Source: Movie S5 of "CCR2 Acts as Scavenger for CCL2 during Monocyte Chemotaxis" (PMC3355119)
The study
The authors expose freshly isolated, untransfected primary human monocytes, plated on poly-lysine and Matrigel-coated glass, to fluorescently tagged CCL2 released from a micropipette. They follow the cells and the tagged chemokine by time-lapse confocal microscopy at 37°C.

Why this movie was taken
It is a competition test. CCL2 can bind both CCR2 and the scavenger receptor D6. The micropipette dispenses 100 nM CCL2-mCherry together with 10 µM unlabelled CCL22, another D6 ligand, in large excess to compete for D6. Single panel: DIC image in grey overlaid with CCL2-mCherry fluorescence in red (excitation 594 nm, emission 620–680 nm). Red reports the tagged chemokine, not the receptor; CCL22 is not visible. 63× objective, one frame every 5 s; the printed clock (mm:ss) runs from 00:00 to 12:20. No scale bar in the frames.

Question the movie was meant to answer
With excess CCL22 present, how do the monocytes behave in shape and movement, and does CCL2-mCherry signal become associated with them, and if so when and where?

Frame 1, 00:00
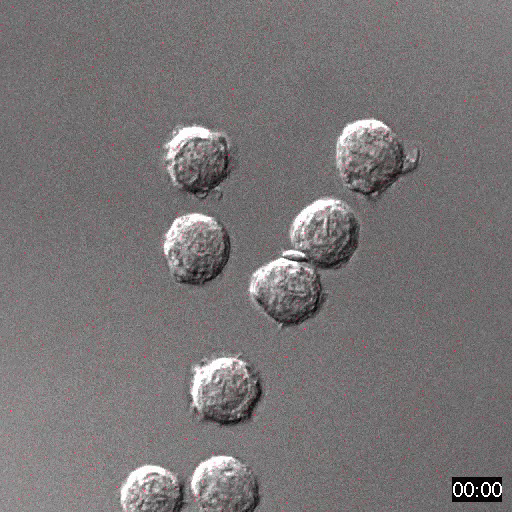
These are primary human monocytes, blood cells that crawl toward CCL2 released at sites of inflammation. CCL2 binds CCR2, a G-protein-coupled receptor that, in work on leukocytes, signals through Gi to drive actin assembly at a leading edge and myosin contraction at the rear; bound receptor can also be internalised with its ligand. D6 binds both CCL2 and CCL22 [PMC9168005], but as a scavenger it carries chemokine inward for degradation without classical G-protein signalling. Here excess CCL22 should occupy D6, so any CCL2-mCherry the cells still collect would more likely have come through CCR2. Shape change alone will be harder to assign, since CCL22 could also act through CCR4 if these cells carry it.

At the start the eight monocytes are mostly round and unpolarised, with granular interiors and no consistent front. They are not wholly quiet: several have small ruffles or blebs, and the cell at upper right extends a thin protrusion, probably actin-driven probing of the Matrigel. Two cells touch, with a small lens-shaped body at their junction that may be a platelet. No pipette is in view, so the sparse speckle in the CCL2-mCherry channel cannot be chemokine. It is denser over cells than over medium but forms no patches, which fits noise with some cell autofluorescence. This is the baseline for judging later binding or uptake.

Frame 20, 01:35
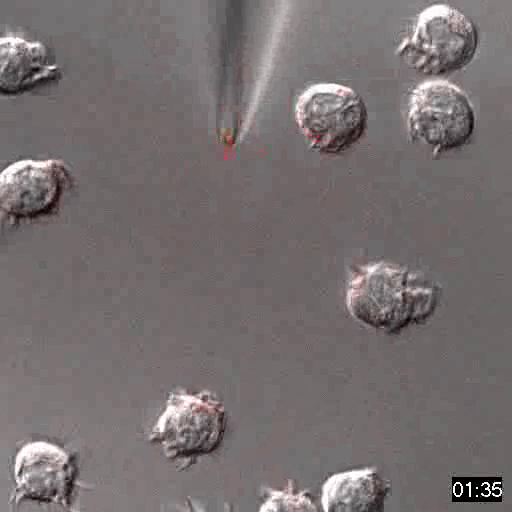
The monocytes have responded to the chemokine source within seconds. The pipette tip, bright with CCL2-mCherry, is in place by 00:30, when most cells are still fairly smooth. By 00:45 many bristle with ruffles and spikes, a speed that fits Gi signalling to Rac and actin. CCL22 acting on CCR4 could contribute but is not needed: in the companion recording with CCL2-mCherry alone, monocytes ruffle about as soon after the tip arrives.

CCL2-mCherry becomes detectable by about 00:55 on the monocyte nearest the tip and by 01:00 on a second, more distant cell, so shape change precedes visible binding by 10 to 15 s. By 01:35 several cells carry it in patches, mostly on the side facing the pipette and often among ruffles. With D6 presumably occupied by CCL22, this favours CCR2 binding, either because ligand is densest there or because receptor gathers there; whether any is internalised is unclear.

Polarity is not settled: the cell that had the early protrusion now has a broad lobe pointing away from the pipette, with signal on its opposite edge. The whole field shifted during pipette positioning, so directed crawling cannot yet be claimed.

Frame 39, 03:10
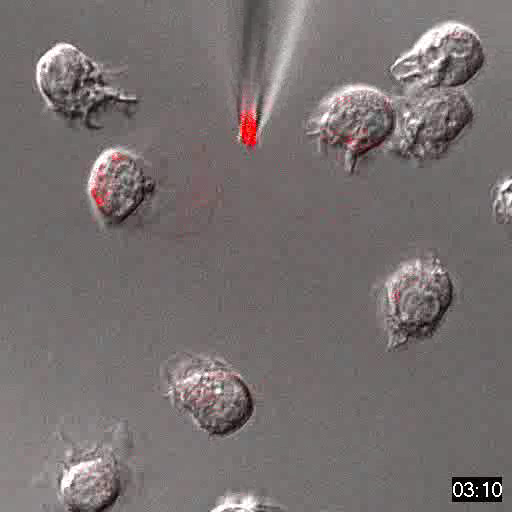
Several monocytes have now become polarised and are crawling toward the source: discounting the field jump near 01:50, the left-hand cell advances about one cell diameter, its upper neighbour turns a branching front toward the pipette, and the lower cell of the right-hand pair also closes in. The response is uneven, as the cell closest to the tip ruffles and extends a stalk but stays put.

The left-hand cell reverses the side on which it holds chemokine, then loads that side. It first sends a thin process toward the tip with sparse CCL2-mCherry at its base; between about 02:05 and 02:30 the signal passes to the rear half, and by 02:55 it has grown several-fold there. Most rear ligand was therefore collected after the reversal. Probably ligand-bound CCR2 is swept rearward with the cortex, internalised into endosomes behind the nucleus, or both; one optical plane cannot separate these. The process shrinks to a knob, but faint chemokine with a curved edge appears ahead of it by 03:10, possibly a very thin new front. The upper neighbour polarises with almost no detectable ligand, so strong accumulation is not required, and CCL22 acting through CCR4 remains possible.

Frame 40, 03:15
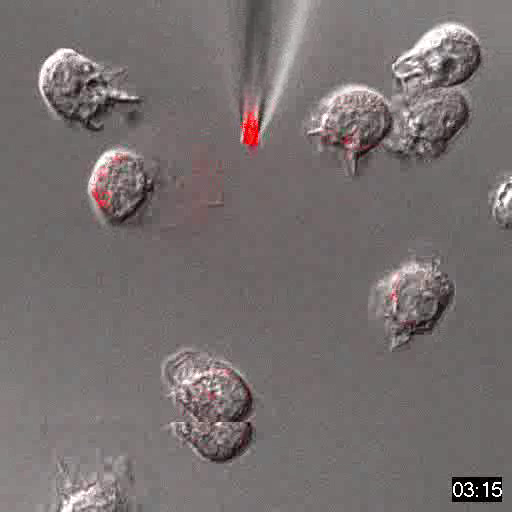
The monocytes changed little in these 5 s, and the lower one has not divided. The field jumped while this frame was being scanned, so the cell's lower half was recorded twice; the cell at lower left shifts down for the same reason. Displacement below the break is therefore not crawling.

That lower cell's thin, folded veil stands out on its upper-left side, probably an actin-rich lamella, although a small focus change could also have sharpened it. It faces only partly toward the pipette. The cell nearest the tip keeps its stalk, again without advancing.

The left-hand monocyte still holds its CCL2-mCherry grains at the rear, while the faint chemokine between its front and the tip now borders a sharper short ridge. This patch probably lies on a very thin lamella spreading sourceward, too flat to give much contrast, rather than free in the medium, where no comparable patch is seen. Signal thus persists on the side away from the source, which fits rearward transport or retention in endosomes better than simple binding where ligand is densest. It does not show which receptor carried it.

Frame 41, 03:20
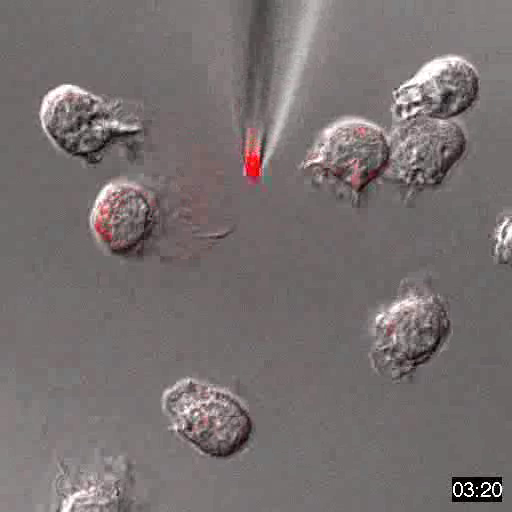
The left-hand monocyte is spreading a very thin lamella toward the source: fine curved ridges, including a sharper one near its far margin, now mark a faint fan reaching more than a cell diameter from the body. The chemokine haze lies on or over this sheet, so that cell's front probably carries sparse CCL2-mCherry while the dense grains remain at the rear. That arrangement fits an actin-driven front with ligand retained behind it, though the receptor is still not identified.

The monocyte to the right of the tip broadens its ruffles on the pipette side, and its chemokine now stands out at the stalk's base and along the adjoining edge. Ligand may be concentrating where the membrane folds, though one optical plane cannot show whether it is inside. Its neighbour shows a short process at its lower edge.

Cells and pipette shifted down together, so this is not crawling. The lower monocyte is whole, confirming it did not divide.

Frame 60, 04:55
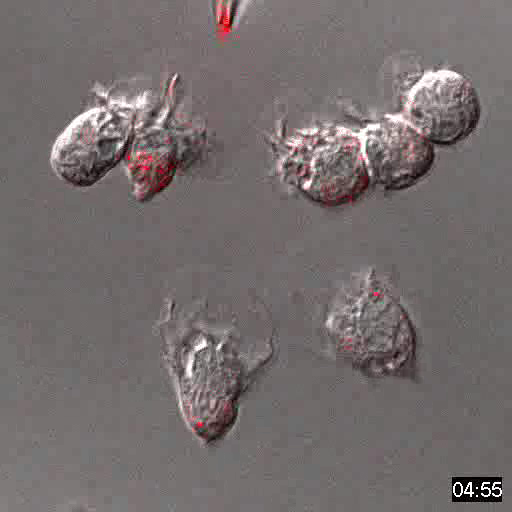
The monocytes are re-aiming their polarity at a source that has moved, which is stronger evidence of chemotaxis than their earlier crawling. The pipette was drawn away from the cells between 03:20 and 03:50. The left-hand monocyte's thin fan folds back into ruffles carrying some CCL2-mCherry, confirming it as membrane, and its front swings toward the new tip position by about 04:25. Its dense chemokine grains shift to the new rear, filling the tapered back half by 04:55. Ligand-receptor complexes, or endosomes holding them, are probably carried along as the actomyosin axis turns.

Both lower monocytes polarise. The lower-right one turns its ruffles sourceward by 03:55 and elongates behind a raised process by 04:15. The other sends out a faint veil from about 04:00, then elongates between spread processes and a narrow tail, where its grains now collect; its rear has barely advanced, so extension precedes translocation. The upper-right cell extends stiff fingers from 03:35, yet keeps a round body and withdraws them by 04:55. The right-hand cell beside the old tip loses its stalk and ruffles on its pipette-facing side, with ligand mostly along the opposite edge. CCL2 handling thus persists with excess CCL22 present, consistent with CCR2, though CCR4 could still contribute to steering.

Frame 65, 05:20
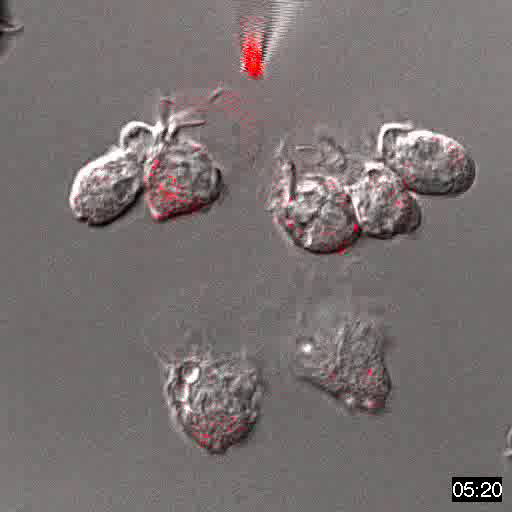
The lower monocyte now turns extension into translocation: after allowing for the downward field shift, its tapered tail advances about a third of a cell length toward the body within 25 s and the cell becomes compact. This is probably myosin-driven rear contraction with release of adhesion. Its CCL2-mCherry grains stay in the shortening rear. The neighbouring lower-right monocyte, already polarised, trades its raised process for a thin fan up and leftward toward the source, with its few grains now near the opposite corner.

The ligand-rich left-hand monocyte rounds up its tail and sends stiff finger-like processes toward the tip. Faint chemokine arcs beyond them may mark another thin membrane sheet, but ligand in the medium is possible. Its dense signal remains at the side and rear. The upper-right monocyte makes a second attempt: round again at 04:55, it elongates and raises a hooked fold with little ligand, so polarisation again occurs without strong accumulation. Excess CCL22 blocks neither response, consistent with CCR2, though a CCR4 contribution remains possible.

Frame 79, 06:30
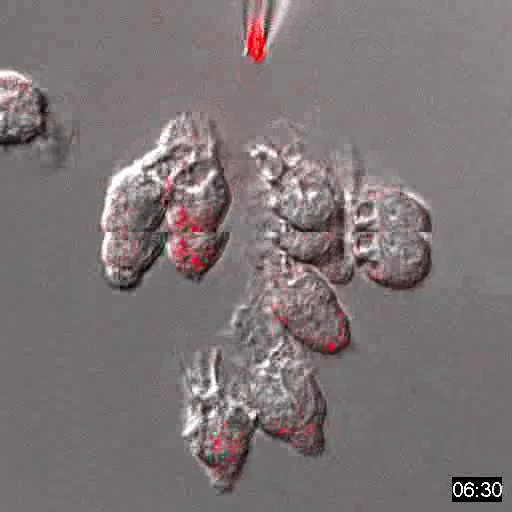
The monocytes are converging on the source as a group, despite the pipette being drawn a little farther away near 05:50. The middle cell of the right-hand group spreads, moves nearly a cell diameter toward the tip and passes the ligand-bearing neighbour that had been closer. The lower-right monocyte crawls up and inward until it touches the lower one, and another enters at the left. The upper-right cell retracts its process and rounds up, so its second attempt at polarity also lapses.

The ligand-rich left-hand monocyte's fingers become ridges of a ruffling veil by 05:45, supporting the membrane-sheet reading of the faint chemokine arcs. Its rear pinches into a ligand-bearing knob as grains condense there, while its neighbour elongates with little ligand. Rearward actomyosin flow or endosome clustering probably sustains this arrangement. CCL22 excess still prevents neither chemotaxis nor ligand retention, favouring CCR2 without proving it.

The waists at 06:30 are a scan jump duplicating cells, not division.

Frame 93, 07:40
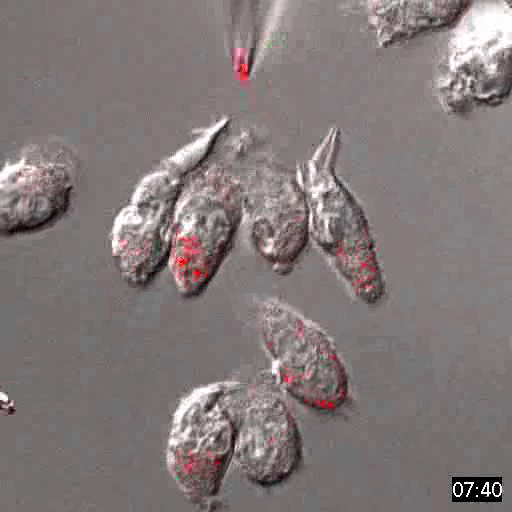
The leading monocytes now form an arc of polarised cells aimed at the source, and two that had carried little ligand acquire it as they polarise. The left-hand neighbour keeps a smooth body until 07:15, then drives a spear-like process toward the tip by 07:30 and narrows behind it; CCL2-mCherry grains appear in its rear. The upper-right monocyte, after two lapsed attempts, elongates from 06:55 and ends with a forked front and a ligand-filled rear. Either collection rises once cells polarise, or rearward flow gathers sparse ligand until it is visible.

The ligand-rich cell spreads a thin front while retaining its rear grains. The front row pulls away from the cells behind, probably by crawling, since the field also shifted. The lower pair withdraws its long veil and bunches together, while the left-edge cell still carries sparse ligand toward its front. Uptake despite excess CCL22 further favours CCR2, without showing that D6 is fully blocked.

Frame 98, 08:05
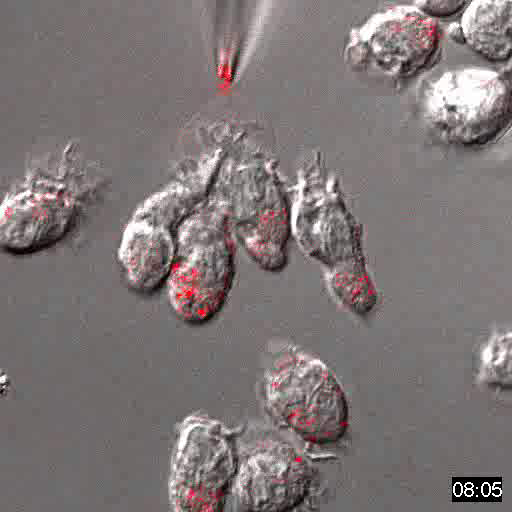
The middle cell of the front row is now translocating and collecting ligand behind its front. It throws a broad, ruffled veil past its neighbours' tips while its rear narrows and, measured against the pipette, advances about a third of a cell length. CCL2-mCherry, almost absent from this cell at 07:40, appears in its rear from about 07:50 and fills it by 08:00. As in the previous two late collectors, rearward flow or fresh uptake could explain this; here it accompanies rear contraction.

The cells on either side shorten their spear and fork as their bodies draw forward, probably by actomyosin contraction, and the right-hand one constricts just ahead of a ligand-filled rear lobe that stays attached. The ligand-rich monocyte keeps its grains but barely advances, so carrying more chemokine does not mean faster crawling. A newly visible upper-right monocyte also holds ligand opposite the source. Excess CCL22 still stops neither response, consistent with CCR2.

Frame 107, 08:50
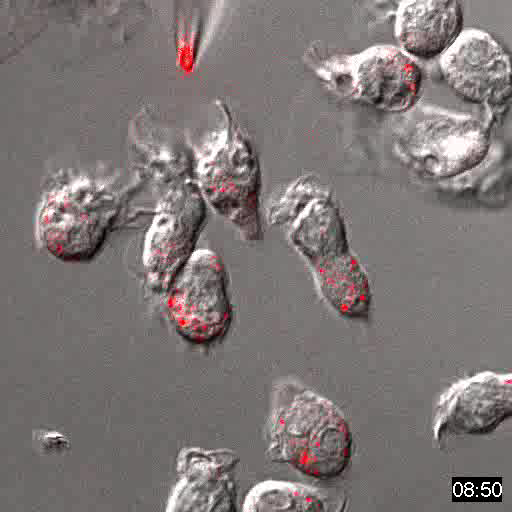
The monocytes keep following a source that is drawn farther away, and tagged chemokine again ends up behind their fronts. Discounting the later field shift, the middle cell advances about half a cell length, carrying CCL2-mCherry in its rear half. Its left neighbour first withdraws its spear to a smooth oval by 08:35, then by 08:50 drives a new ruffled front up beside the middle cell, with sparse grains behind. The left-edge monocyte crawls toward the tip and extends its veil until it meets its neighbours' processes; its grains, near the front earlier, now lie mainly at the side and rear. This one cell therefore shows redistribution, probably by rearward cortical flow or endosome transport, though fresh uptake may add to it.

The right-hand cell's front stalls while its rear draws up, and its chemokine resolves into discrete spots, suggestive of endosomes. The ligand-rich monocyte shortens its front and again lags. The upper-right cell extends a process sourceward, its ligand opposite, while its formerly round neighbour spreads veils with little ligand, largely off-target. Responses remain uneven, but excess CCL22 still blocks neither migration nor ligand retention, as expected if CCR2 carries CCL2.

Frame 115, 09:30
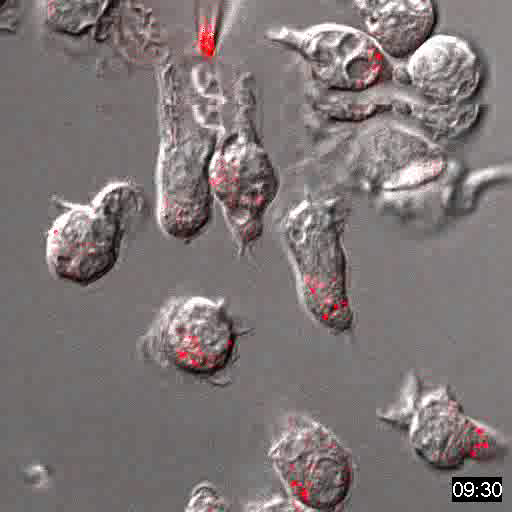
The monocytes keep steering toward a source that has shifted sideways, but at very different speeds. The left cell of the front row moves most: its rear advances roughly half a cell length, pulls clear of the ligand-rich cell and draws level with its neighbour, while a thin process reaches sourceward. Sparse CCL2-mCherry collects behind. The middle cell folds its spire into an arched ruffle by 09:10, then extends again. A scan jump at 09:30 duplicates bands of the upper field, exaggerating both fronts.

The lower-right monocyte turns its hooked front into a forked one aimed sourceward, with ligand packed in its tail. The left-edge cell withdraws from its neighbours and raises a curled process toward the tip's new side. The ligand-rich cell instead rounds up and stalls, its grains retained, so ligand load still does not predict motility.

Large round compartments appear in the upper-right monocyte, possibly macropinosomes, or vacuoles brought into focus; its CCL2-mCherry stays mostly beside them, opposite the source. CCL22 excess still prevents neither response, consistent with CCR2.

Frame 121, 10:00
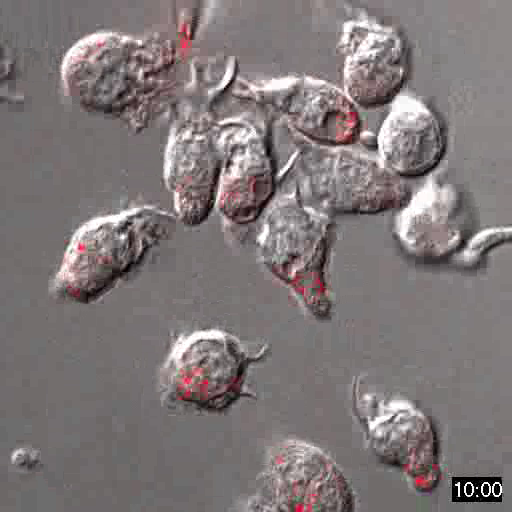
The monocytes are closing on the source from both sides, a pattern that drift or flow would not readily produce. Across the pipette from the main group, the upper-left cell points a ragged, ruffled front at the tip, with CCL2-mCherry sparse over body and front rather than at its rear.

In the main group, the middle cell of the front row draws its body forward, pinches its tail by 09:50, and brings its chemokine into the back half, probably by rear contraction. The cell to its right advances over a third of a cell length, with grains in its narrowing tail. The flat cell I called largely off-target now elongates toward the source and clears its blurred neighbour, with only faint rear signal. The left-edge cell elongates too.

The vacuolated monocyte's ligand forms a crescent between a large compartment and its rear edge, suggesting crowding beside the vacuole rather than filling it. The ligand-rich cell stays round and stalled. Directed movement and ligand retention persist under CCL22 excess, consistent with CCR2 without excluding CCR4 or residual D6.

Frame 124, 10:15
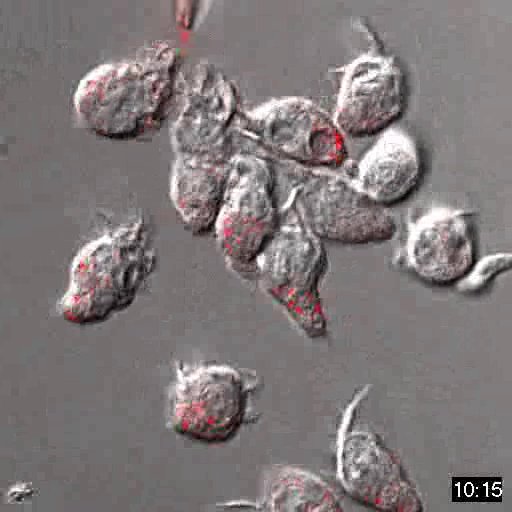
The monocytes are moving their bodies into fronts they had already extended, again following a source drawn farther off at about 10:10. The clearest case is the left cell of the front row: granular cytoplasm fills its formerly thin front, a waist forms and, after allowing for the downward field shift, its rear advances about a fifth of its length with sparse CCL2-mCherry still behind. Rear contraction probably drives this flow. Across the source, the upper-left cell withdraws its lower ruffles, keeps the lobe nearest the tip and moves inward.

The left-edge monocyte swings its ruffling front to follow the tip, its ligand trailing into a rear knob. In the vacuolated cell, CCL2-mCherry narrows to a bright band between compartment and rear edge, supporting exclusion from that vacuole. Focus also shifted, so the sharper spikes on the right-hand cells need not be new growth. The ligand-rich cell still stalls. Migration and ligand retention continue despite CCL22.

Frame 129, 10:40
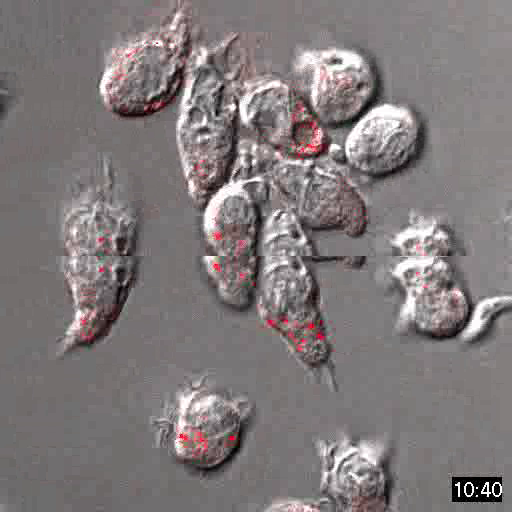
The monocytes keep pulling toward a source that has now been drawn out of view, but not all hold their fronts. The left-edge cell reorganises most. Between 10:20 and 10:30 it swaps its sideways ruffles for a broad, spiked veil facing the departing tip, while its rear tapers into an adherent tail packed with CCL2-mCherry. The left cell of the front row loses its waist and becomes a spindle with ligand in its narrow rear. Behind it the middle cell, earlier a leader, withdraws its front into a smooth oval, and its few grains lie mid-body rather than in a tail. Across from the spindle, the upper-left cell narrows its front to a point. The smaller right-hand cell, round until now, raises a ruffled lobe by 10:30; the duplicated band at 10:40 is a scan jump that exaggerates it.

In the vacuolated cell, CCL2-mCherry extends from the rear-edge band to surround a dark compartment by 10:30. Ligand-bearing endosomes probably crowd around this vacuole, although focus also changed. The upper-right cell withdraws its long spike and rounds, so responses remain uneven. Ligand retention persists despite CCL22, still consistent with CCR2.

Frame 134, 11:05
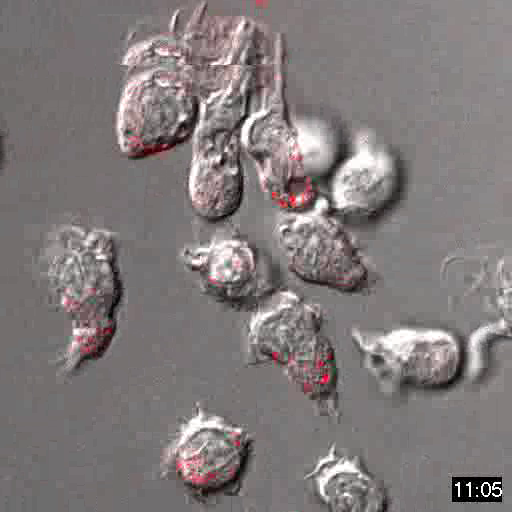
The monocytes are splitting into responders that extend toward the returning source and others that seem to lose their grip. After the tip reappears at 10:45, the vacuolated cell changes most: round at first, it elongates by 10:50 and drives out a long narrow front by 10:55, while its rear barely moves. Its CCL2-mCherry gathers around and behind the dark rear compartment. The upper-left monocyte spreads a spiked veil tipward as its ligand settles at the opposite edge; the scan jump at 11:05 duplicates its ruffle. Between them, the spindle draws in its tapered tail and pulls clear of the cells behind, probably by rear contraction.

The middle cell, which had led the row and loaded its rear with chemokine, fails most completely: by 10:55 it has balled up into a bright, raised body with a ragged fringe and only a trace of signal in focus. Polarity and ligand load therefore do not guarantee continued migration. The upper-right cell blurs abruptly at 10:55 while adjacent cells stay sharp, so it probably lifted off; its neighbour begins to blur by 11:05. The ruffled right-hand cell swings sideways, only partly toward the tip. Rearward ligand retention still accompanies polarisation despite CCL22, consistent with CCR2.

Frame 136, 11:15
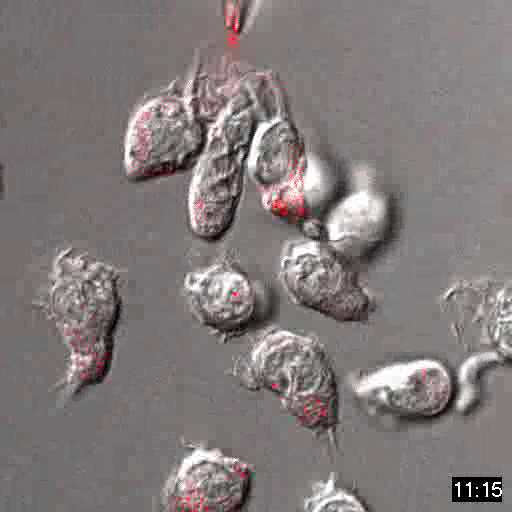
The front-row monocytes are bringing their cell bodies up behind fronts that now converge beneath the source. The vacuolated cell changes most: its narrow front bends toward the tip as the tip shifts sideways, its body bulges into the space behind the front, and its rear draws in. This fits rear contraction pushing cytoplasm forward. Its CCL2-mCherry now forms a compact rear mass and a streak along one side. The dark compartment flattens at 11:10 and is indistinct by 11:15; it may have collapsed, but a focus change is equally possible.

The rear of the spindle between the two other leaders also advances slightly after allowing for the downward field shift. The upper-left monocyte keeps ligand at its rear and shows more along its outer side.

The second blurring cell loses its visible granules, supporting lift-off. Behind the front row, the former middle cell stays balled up with a few grains, while one cell with little ligand narrows into a waist, so polarised shape again does not require strong accumulation. Rearward ligand retention persists despite CCL22, consistent with CCR2.

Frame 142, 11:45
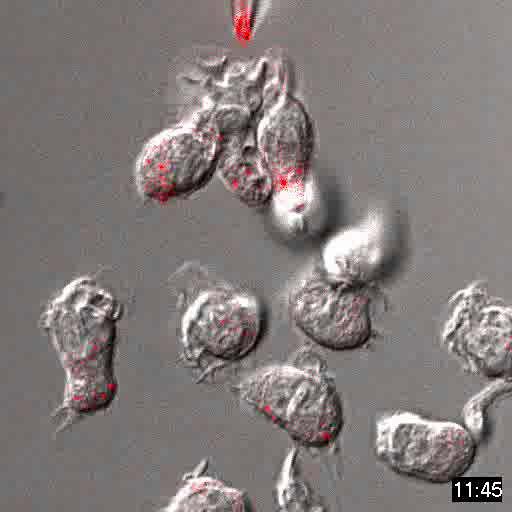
The front-row monocytes keep converging beneath a source that is drawn back by 11:25, and the left front-row spindle moves its body most: after allowing for the late downward field shift, its rear advances about a third of a cell length. Its back half bunches into a compact, lumpy mass holding discrete CCL2-mCherry grains, probably through myosin-driven rear contraction. The upper-left monocyte's ligand shifts from its outer flank to its rear, while the left-edge cell's gathers behind a waist, again fitting rearward flow or endosome transport.

The first lifted-off cell comes to lie over the vacuolated cell's rear by 11:25 and is probably tethered there. It hides that rear, so the intense ligand patch at their overlap cannot be assigned with certainty.

Behind them, the waisted cell rounds up, so its polarity was transient. The former middle cell, balled up earlier, flattens back into focus with curved flaps and scattered grains, but its flaps point mostly away from the source. The ruffled right-hand cell flattens into focus too, suggesting re-adhesion; the band at 11:40 is a scan jump, not division. Ligand retention persists despite CCL22.

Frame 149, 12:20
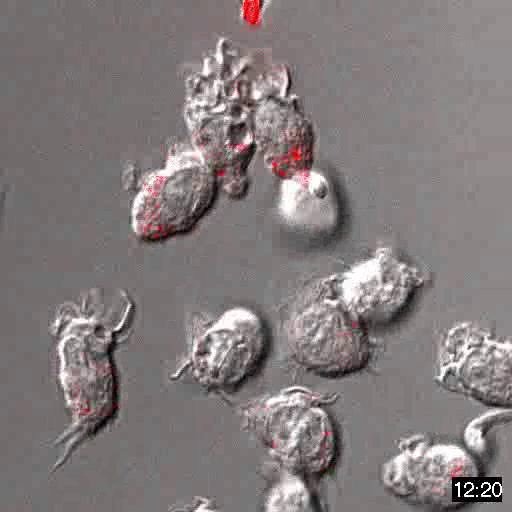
The front-row monocytes finish the sequence still pulling toward the receding source. The left spindle moves most: its lumpy rear rounds into a stump by 12:00 and is a small knob by 12:20, while its body passes forward beneath a broad, spiked ruffle. This fits myosin-driven rear contraction behind an actin-rich front.

The floating cell slides off the vacuolated monocyte's rear, and the intense CCL2-mCherry stays with the crawler as clustered grains, largely settling the overlap I could not assign at 11:45. The upper-left cell shows little net advance, its ligand along the rear and outer flank. The left-edge cell trades its veil for curled processes and draws out a forked tail, probably still adherent, with ligand just ahead of it.

The second blurred cell regains granules and spikes from 12:10, suggesting re-adhesion, though focus may contribute.

Thus, to the end, excess CCL22 prevents neither chemotaxis nor rearward ligand retention. This supports CCR2-mediated collection, without excluding residual D6 uptake or CCR4 steering.

